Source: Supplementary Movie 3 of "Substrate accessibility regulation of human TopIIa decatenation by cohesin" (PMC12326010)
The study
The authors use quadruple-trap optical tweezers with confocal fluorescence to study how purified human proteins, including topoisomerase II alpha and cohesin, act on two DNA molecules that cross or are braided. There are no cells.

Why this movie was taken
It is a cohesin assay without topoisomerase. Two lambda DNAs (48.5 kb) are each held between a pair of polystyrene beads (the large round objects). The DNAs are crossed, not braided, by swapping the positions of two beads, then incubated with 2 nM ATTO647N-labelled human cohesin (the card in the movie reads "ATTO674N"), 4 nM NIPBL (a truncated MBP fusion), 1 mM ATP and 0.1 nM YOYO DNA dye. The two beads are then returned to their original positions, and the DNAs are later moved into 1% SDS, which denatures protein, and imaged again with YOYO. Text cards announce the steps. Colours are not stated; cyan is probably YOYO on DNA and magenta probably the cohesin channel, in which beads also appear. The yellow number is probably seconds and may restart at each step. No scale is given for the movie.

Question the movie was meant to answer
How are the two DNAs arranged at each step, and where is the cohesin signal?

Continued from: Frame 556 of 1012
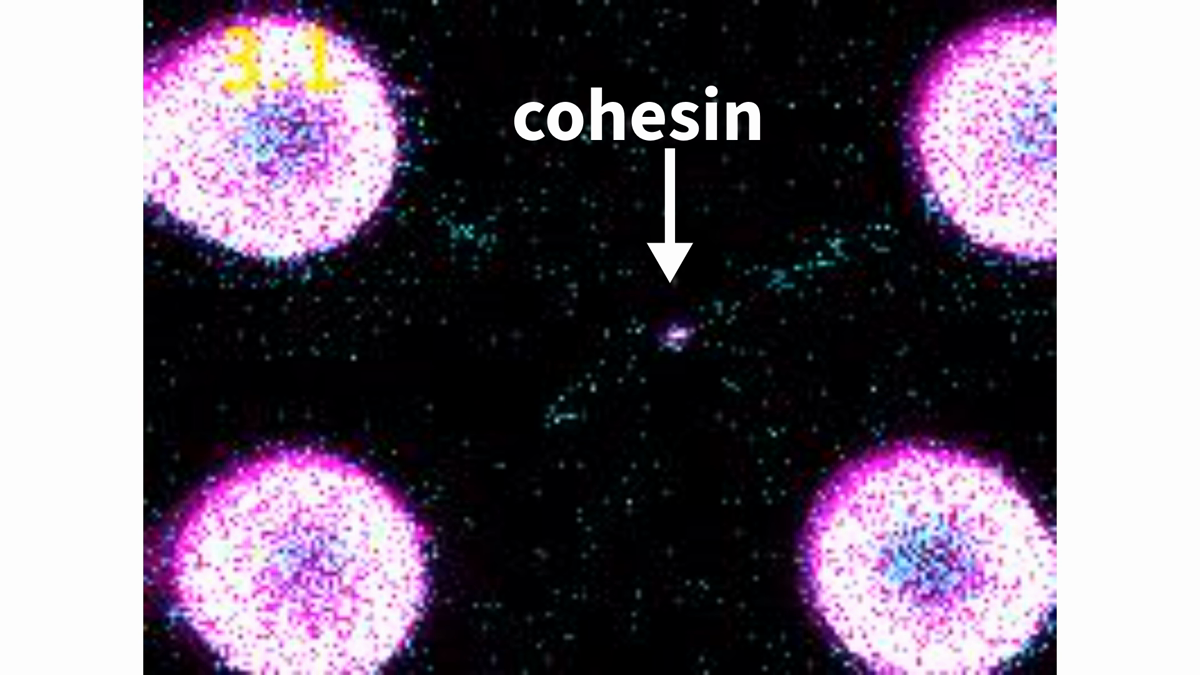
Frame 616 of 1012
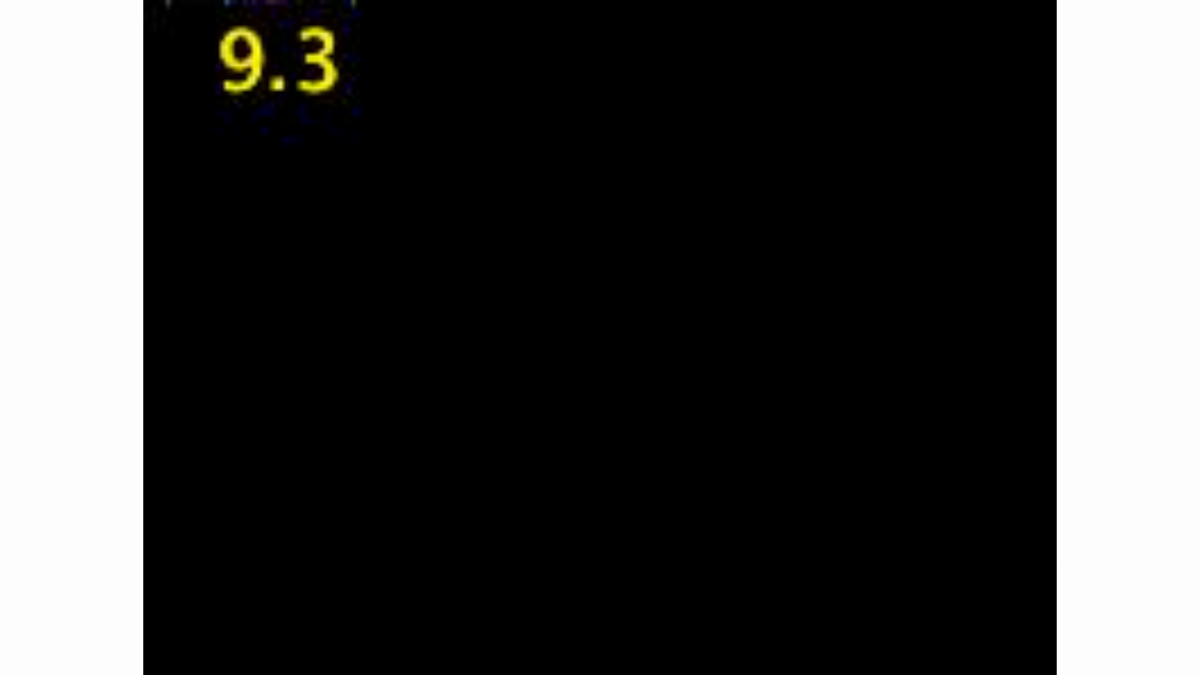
The cohesin-centred junction still holds the two DNAs together, and the 6.2 s scan gives the clearest evidence so far. YOYO now marks parts of all four arms, including the B1 and B3 sides that were barely traceable at 3.1 s, and all of them converge on the cohesin spot. The changing patches probably reflect sparse dye and DNA fluctuation rather than gaps in the duplexes.

The arms meet at one point, with no visible stretch of DNA lying side by side, so the link is local at this resolution and not extensive zippering. The junction barely shifts between 3.1 and 6.2 s, giving no sign of cohesin sliding along either DNA, although this is too short to exclude slow movement.

At 9.3 s the scan appears to stop almost at once, since the beads are missing along with the DNAs. This is therefore not bridge rupture or cohesin release, and DNA entanglement remains to be tested with SDS.

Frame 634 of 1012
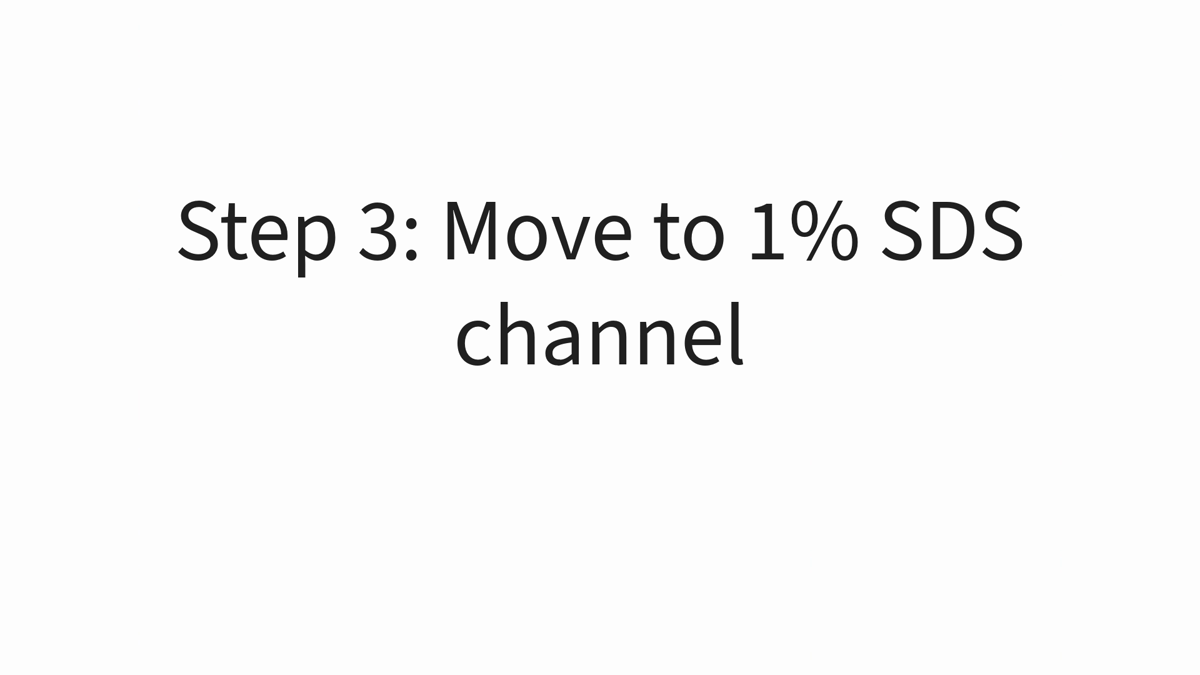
The DNAs and cohesin are out of view while the card announces the move into 1% SDS, so the last evidence is still the cohesin-centred junction seen at 6.2 s.

SDS should unfold cohesin and strip it from DNA, but it leaves the duplexes' backbones, and so any entanglement between them, intact. If cohesin holds the junction, its signal should go and the DNAs should run separately from B1 to B2 and from B3 to B4. If the duplexes are wrapped around each other, they should stay bent together without cohesin.

Separation would show that the link depends on protein, but not how it holds. A ring entrapping both DNAs and cohesin binding each one directly would both fail, because an uncrosslinked ring opens when its subunits denature. A link that gave way during the move, before SDS acted, would also look the same.

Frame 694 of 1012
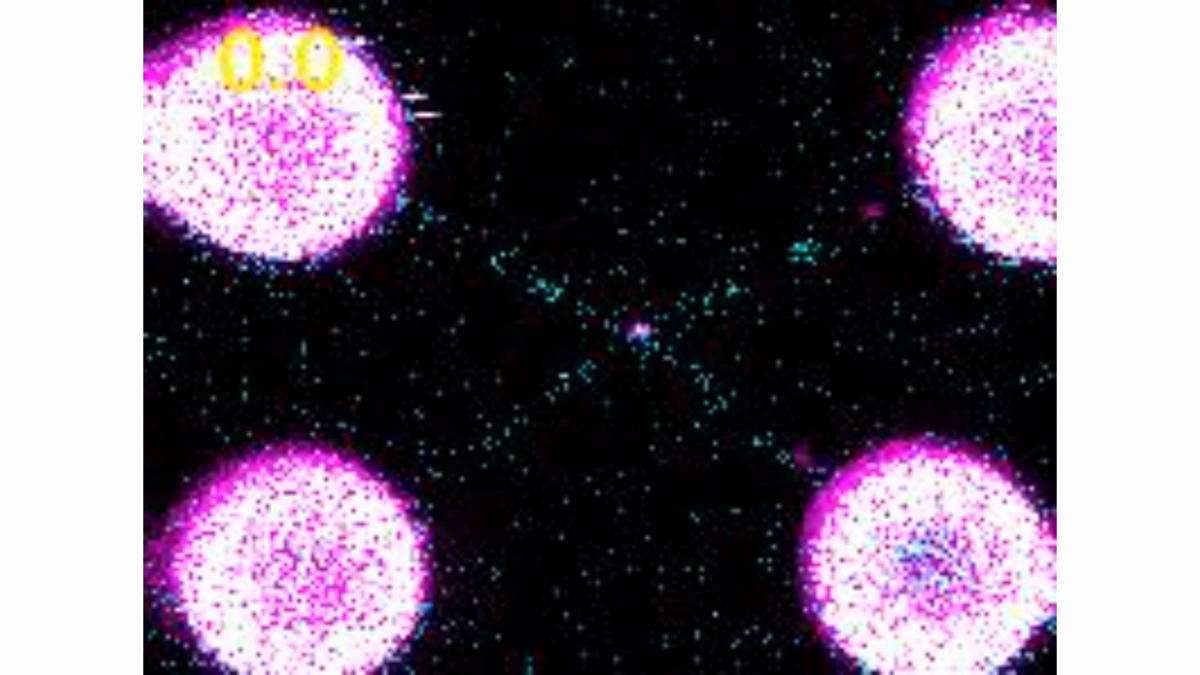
The two DNAs are still joined with cohesin at their junction when the clock restarts at 0.0, so the link has not visibly failed after the card announcing the SDS move. YOYO marks parts of all four arms, which converge on the central cohesin spot. The beads are unlabelled here, but no re-crossing was announced, so I read this X as the same bridge.

An intact-looking cohesin focus is not what full exposure to 1% SDS should leave, since the detergent denatures protein rapidly. This is a new scan and not a replay of the earlier buffer images, so it was probably taken before SDS reached the DNAs. It should not be read as an SDS-resistant bridge or as evidence of DNA entanglement.

Two fainter cohesin spots lie on the arms beside two of the beads. They were not evident in the earlier buffer scans, so they may be arm-bound complexes that had been out of focus or had moved, or newly arrived protein; one scan cannot tell. The decisive result is whether the junction and cohesin signal disappear together in later scans.

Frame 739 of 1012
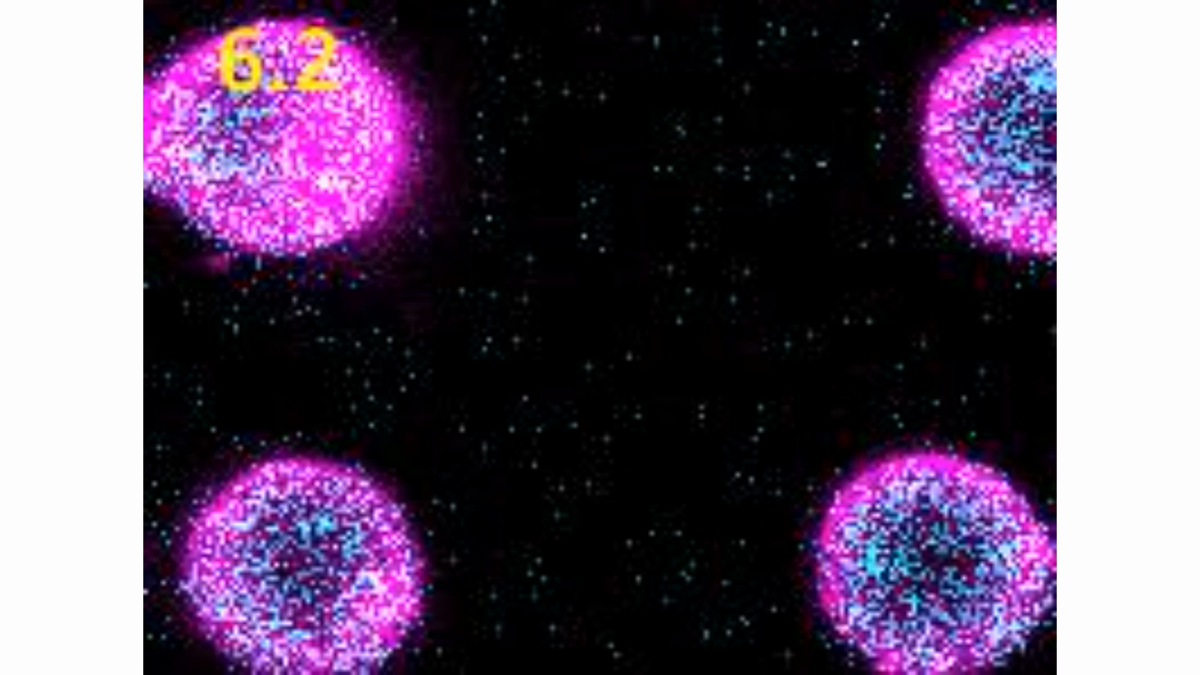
The system meets the SDS channel partway through the 3.1 s scan, and the cohesin-centred junction disappears from view. This supports taking the 0.0 s image as the bridge before SDS reached it. Early in the 3.1 s scan, YOYO patches lie close to the line between two of the beads, far from the old junction. They may be one duplex relaxing after release, or both being swept aside by flow during the move. One patch seems to contain some cohesin signal, so a displaced but intact bridge cannot be excluded.

Further through that scan, a faint streak spans the field and the remaining beads lose much of their YOYO-channel signal, probably as the surrounding solution changes. By 6.2 s neither DNA nor cohesin is visible. SDS probably strips cohesin and may also displace YOYO, so dark DNA does not mean broken DNA, and lost cohesin signal does not show that the duplexes have separated. Restaining with YOYO must decide.

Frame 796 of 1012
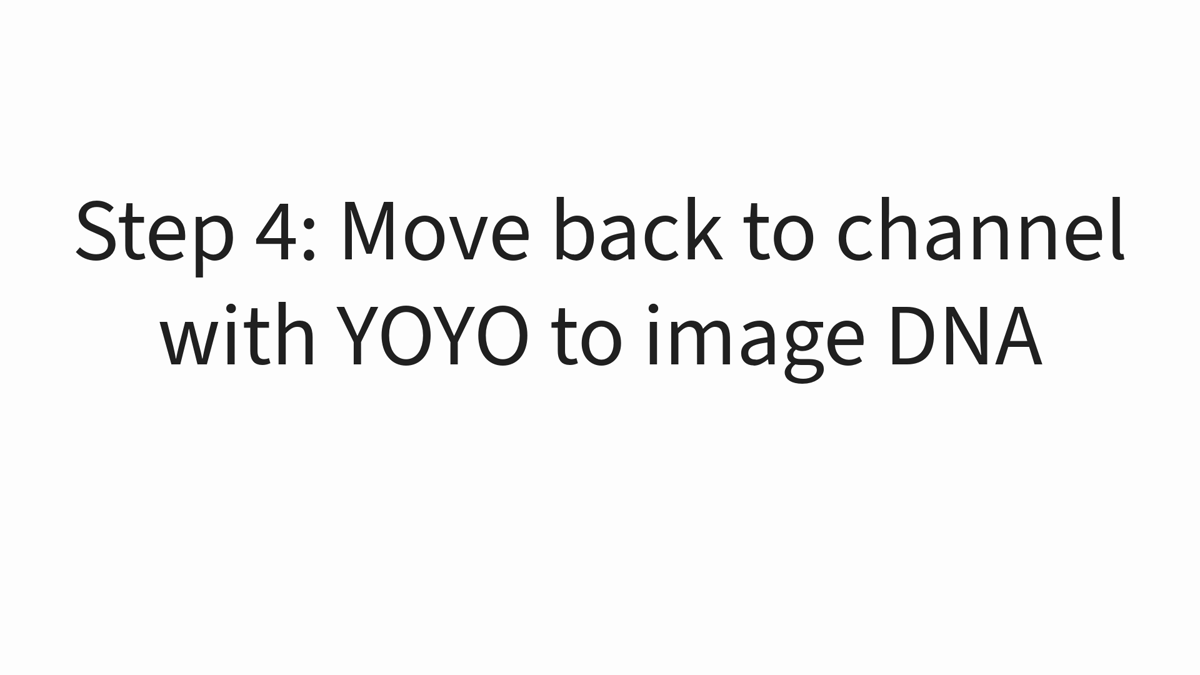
The two DNAs are still tethered out of sight, and no further evidence about the junction appears before the card announces their return to a YOYO channel. The 6.2 s image simply holds, with neither duplex nor cohesin visible between the beads, and the 9.3 s scan stops almost at once, so its darkness says nothing about DNA or protein.

The return is needed because YOYO binds DNA reversibly, and SDS, being anionic, probably draws the cationic dye away from the duplexes. Restaining can therefore reveal DNA that was present but dark. Cohesin unfolded by SDS is unlikely to refold into a working bridge. The card does not say whether this channel also contains fresh cohesin, but duplexes that had separated would no longer be touching, making a new bridge unlikely. Two separate DNAs would thus point to a protein-dependent link, whereas a persistent junction without cohesin would favour entanglement.

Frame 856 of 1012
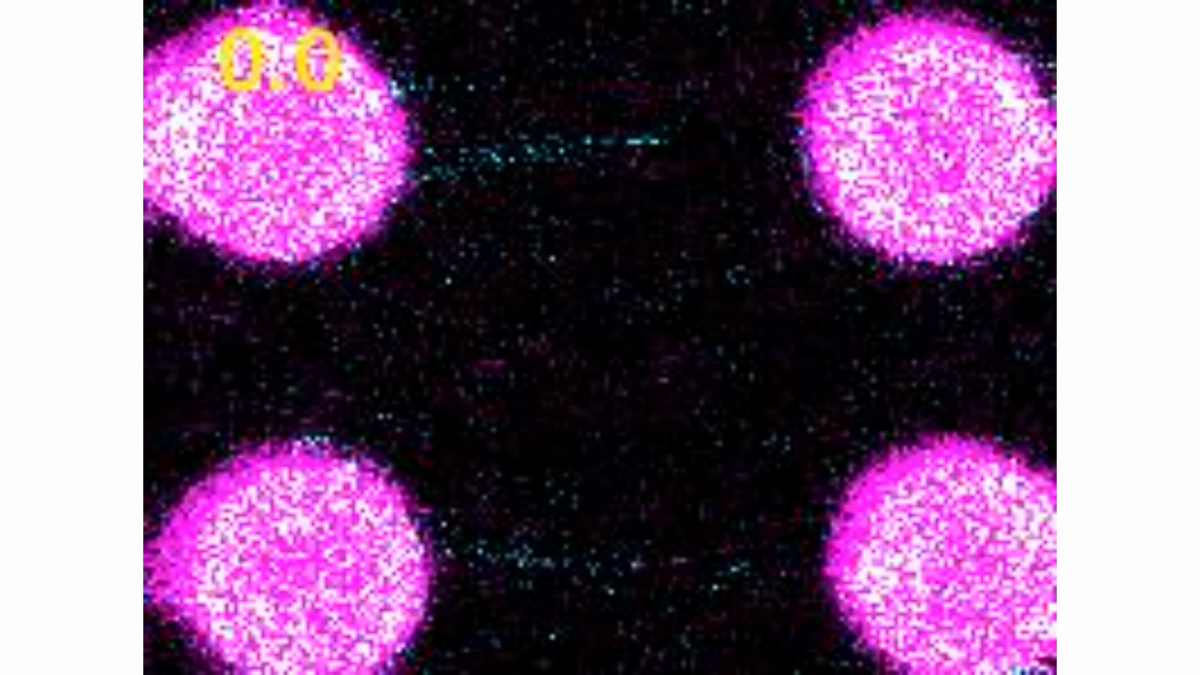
The two DNAs have separated: restained with YOYO, each runs between its own pair of neighbouring beads, with no junction between them. Both traces are faint and patchy, and the first is lost before it reaches its far bead, probably because of sparse dye and DNA fluctuation. Neither bends toward the other, as both did while bridged. The cohesin focus is also gone, with only weak specks no stronger than background where the junction was.

This is the result expected if denaturable protein held the duplexes together. Wrapped DNAs should have stayed joined through SDS, and no topoisomerase was added to pass one through the other. With cohesin at the junction beforehand, a cohesin bridge is the best explanation. A strand break could also release an entanglement, but two extended DNAs make that unlikely, though the first is not traced end to end.

The separation does not reveal whether cohesin entrapped both DNAs or bound each directly, nor exactly when the bridge failed.

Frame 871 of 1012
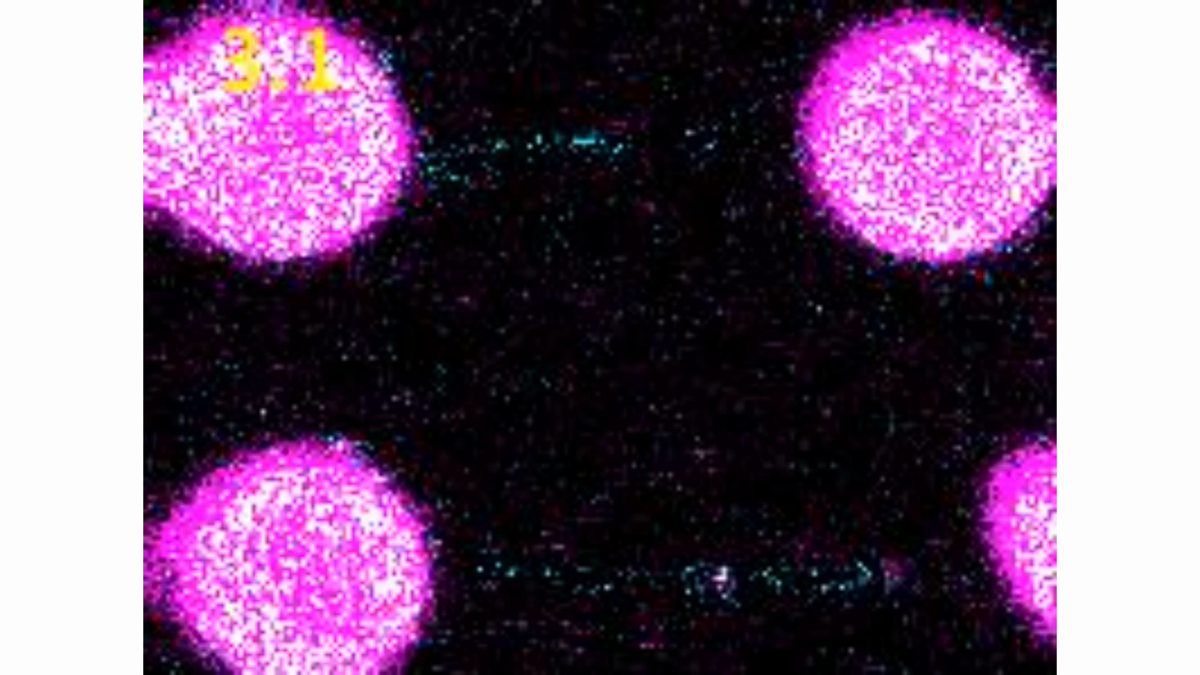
The two DNAs now behave independently, which strengthens the case that the bridge is gone. One bead of the second DNA has been moved outward, and that duplex follows it. Its YOYO trace is straighter and reaches well past the bead's former edge, as expected when slack is pulled out. The other DNA barely shifts and does not bend toward it, so no link is visibly passing the pull between them. The first trace also gains faint YOYO patches nearer its far bead, making a broken strand less likely, although neither DNA is traced end to end.

A small spot with signal in both channels now lies on the stretched DNA, and a fainter cohesin-channel spot lies near the end of the visible trace. These could be residual or denatured cohesin, protein picked up from solution, or debris, and one scan cannot show stable binding. Even if they are cohesin, they lie along one duplex and do not join the two.

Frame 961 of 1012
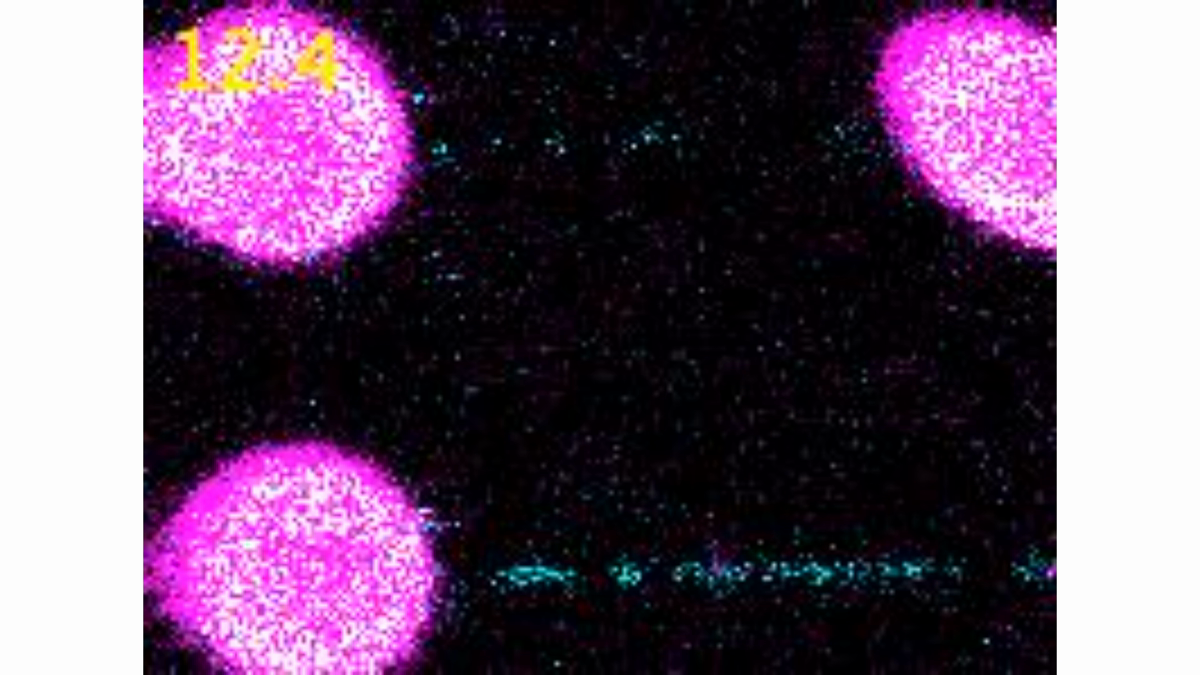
The two DNAs can now be pulled independently, so the separation holds under stretch. The second DNA is drawn out until its far bead leaves view by 6.2 s, and its YOYO trace becomes straighter and, by 9.3 s, more than twice as bright as at 3.1 s, while the first DNA's beads stay put. Tension probably quiets its fluctuations and favours YOYO intercalation, which rises steeply with tension in other single-molecule work (PMC4557362). At 12.4 s the first DNA's far bead moves outward too, without bending the second. The first DNA is still dim and patchy, but at 6.2 s its YOYO reaches close to that bead, and a patch lies beside the bead again after the move, further weakening the broken-strand alternative.

The outer cohesin-channel spot on the second DNA moves outward as the duplex extends and is still at the field edge at 9.3 s and, more faintly, at 12.4 s, so something probably stays bound there for several seconds. The inner spot is weak at 6.2 s, clear at 9.3 s, and faint and nearer the stationary bead at 12.4 s, although the YOYO patches there keep their places. It may slide along the DNA, or different complexes may bind in turn. Diffuse cohesin-channel signal between the DNAs is higher here than in the buffer scans, so free cohesin may be present, though SDS-resistant residue is not excluded. Neither spot links the DNAs.

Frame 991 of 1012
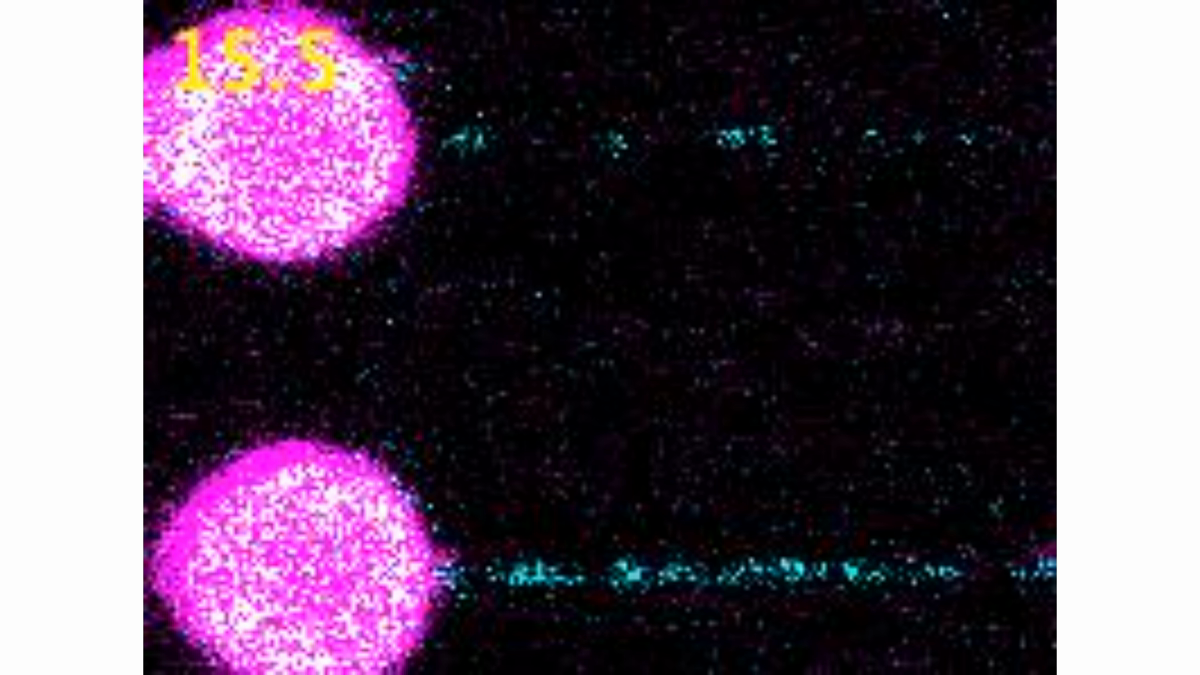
Both DNAs are now drawn out separately, with no link between them. The first DNA's far bead leaves view by 15.5 s, and that duplex answers the pull: its YOYO patches fall on a nearly straight line reaching the field edge, beyond the bead's former near edge. If these are the same patches, those farther from the stationary bead move more, as expected when an intact tether is extended. A broken strand should not follow its bead this way, so that alternative is now weak, although the far attachment is out of view.

The second DNA stays straight and parallel, without bending toward the first. SDS therefore ended the connection without destroying either duplex, which fits a cohesin bridge and not entanglement.

The inner cohesin-channel spot on the second DNA is gone, as expected if its binding was brief, although bleaching is possible. The outer one is only faint at the field edge, where loss, bleaching or further stretching could explain the change. Neither DNA therefore shows lasting cohesin along the part in view.

